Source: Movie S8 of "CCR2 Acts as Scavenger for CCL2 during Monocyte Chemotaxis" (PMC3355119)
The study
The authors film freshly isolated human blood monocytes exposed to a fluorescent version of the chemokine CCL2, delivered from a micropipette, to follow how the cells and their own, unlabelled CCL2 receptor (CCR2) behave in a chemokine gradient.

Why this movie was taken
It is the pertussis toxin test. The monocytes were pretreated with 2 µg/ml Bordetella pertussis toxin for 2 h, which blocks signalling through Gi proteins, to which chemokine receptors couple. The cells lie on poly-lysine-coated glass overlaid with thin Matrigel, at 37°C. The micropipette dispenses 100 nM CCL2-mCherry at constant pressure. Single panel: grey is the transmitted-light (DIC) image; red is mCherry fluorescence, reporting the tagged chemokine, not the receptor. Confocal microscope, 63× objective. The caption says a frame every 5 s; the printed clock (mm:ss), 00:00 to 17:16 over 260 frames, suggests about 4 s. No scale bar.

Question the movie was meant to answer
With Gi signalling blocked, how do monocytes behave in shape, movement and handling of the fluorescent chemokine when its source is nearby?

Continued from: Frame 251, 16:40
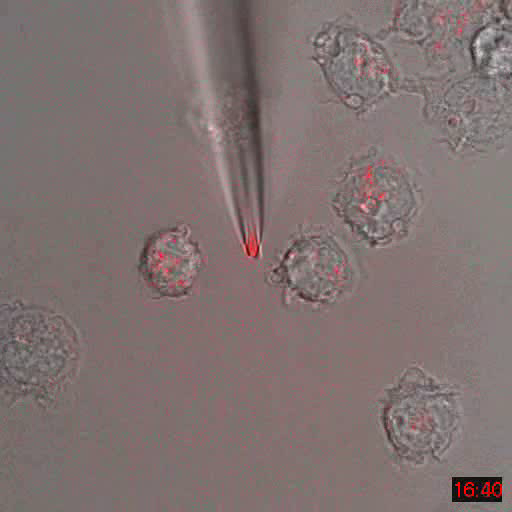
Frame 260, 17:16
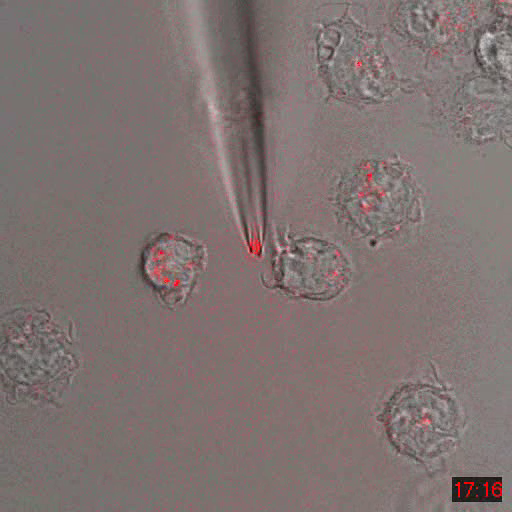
The Gi-blocked monocyte nearest the tip ends with its clearest source-facing asymmetry. From 16:48 its looped knob opens into folds that reach almost to the pipette, and by 17:16 a crest of spikes and curled sheets fills that side while the opposite end is smooth. Polarised protrusion is therefore still possible, perhaps through residual or Gi-independent signalling, but the rear barely moves and the cell stretches more than it crawls. Across the pipette, a tip-facing veil rises by 16:52 and shrinks by 17:04, then a lobe forms on the lower margin: roving again.

CCL2-mCherry spots persist in both cells, mostly away from the source, and the cell across the pipette ends with as much spot signal as at any earlier time. The distant cell's spots gather into one bright central spot, probably clustered endosomes. Beside the cluster, large unlabelled rings remain at the edge away from its neighbours, either macropinosomes or curled folds.

Over 17 minutes, Gi block spared ruffling and probable chemokine uptake, but no cell showed sustained migration to the source. Without untreated cells here, the toxin's share in this remains inferred.

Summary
CCL2 binds CCR2 on monocytes. Normally, Gi signalling helps organise actin into a front, while a partly separate route internalises receptor and ligand. With Gi blocked by pertussis toxin, the monocytes ruffled from 00:00, before the pipette appeared (00:16), and never stopped. Folds, loops and veils formed and vanished within seconds to a minute or so, alternating with rounding (01:40, 12:36) and short-lived elongation. Two loose cells were displaced passively early on. CCL2-mCherry spots appeared inside cell outlines from about 02:32 and multiplied until about 06:00, then persisted through 17:16. Their later rises and falls every 2–3 min mostly follow a slow focus cycle, which also changes the haze, so they do not measure uptake, sorting or supply. The spots are most likely endosomes, with fluid uptake as an alternative. The monocyte nearest the tip made source-facing protrusions at 08:08–09:36 and its clearest asymmetry at 16:48–17:16, yet never crawled sustainedly. Actin assembly and uptake apparently continued without Gi, while a stable front did not form, probably because nothing let one protrusion dominate.

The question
Largely answered, with the comparison resting on companion movies. Shape: the cells stayed mostly round and ruffled, with roving, transient protrusions (01:40, 05:20, 11:12). In the study's movie of untreated monocytes, cells elongate, point a ruffled front at the pipette and travel. Movement: here none travelled persistently; from 04:00 on, the two flanking cells wandered back and forth within about 0.3 of a diameter of net distance. In THP-1 monocytic cells, too, pertussis toxin inhibits migration to CCL2 (PMC4231309). Handling: several cells concentrated CCL2-mCherry in spots (05:20, 11:12, 17:16) that were absent in equally sharp images before 01:36. The companion movie with a CCR2 antagonist shows no such spots in 12 min, which favours CCR2-dependent capture, though its cells and magnification differ. Internalisation is probable but unproven, because one focal plane cannot fully separate endosomes from surface clumps. Still open: whether the Gi block was complete, and whether the toxin itself stimulates ruffling, since its binding subunits can activate Rac independently of Gi in other cells (PMC3202852).

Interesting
1. Approach that does not hold. Measured against a fixed debris speck, the cell across the pipette came about 0.2 of a diameter closer between 05:24 and 08:52, then lost it all by 13:48; the nearest cell gained 0.2 by 09:36 and lost most of it by 11:12. Both ended about 0.1 closer than at 04:00. This looks like wandering more than slow chemotaxis, perhaps with weak residual bias. Moderate confidence; track many cells with and without CCL2 in the pipette.

2. Spots away from the source without a stable front. In the cell across the pipette and the one beside the cluster, spots lay on the far side in over 90% of measurable frames; the nearest cell often did so too, but the formerly sinking cell kept them at its upper margin. Untreated migrating cells in the companion movie carry spots in the rear. An internal axis, such as the centrosome or nucleus, may place ligand vesicles even when Gi cannot build a front. Moderate confidence in position, low in cause; label centrosome, nucleus and Rab5, and move the pipette.

3. Depth can imitate uptake differences. The nearest cell seemed to label late and weakly (05:20), but its spots strengthened around 07:20 just as those of the formerly sinking cell faded, and the same opposition recurred at 15:28. Vesicles at different heights explain this without different CCR2 levels. Moderate confidence; use z-stacks, then CCR2 staining and fluid-phase dextran to separate receptor uptake from gulping.

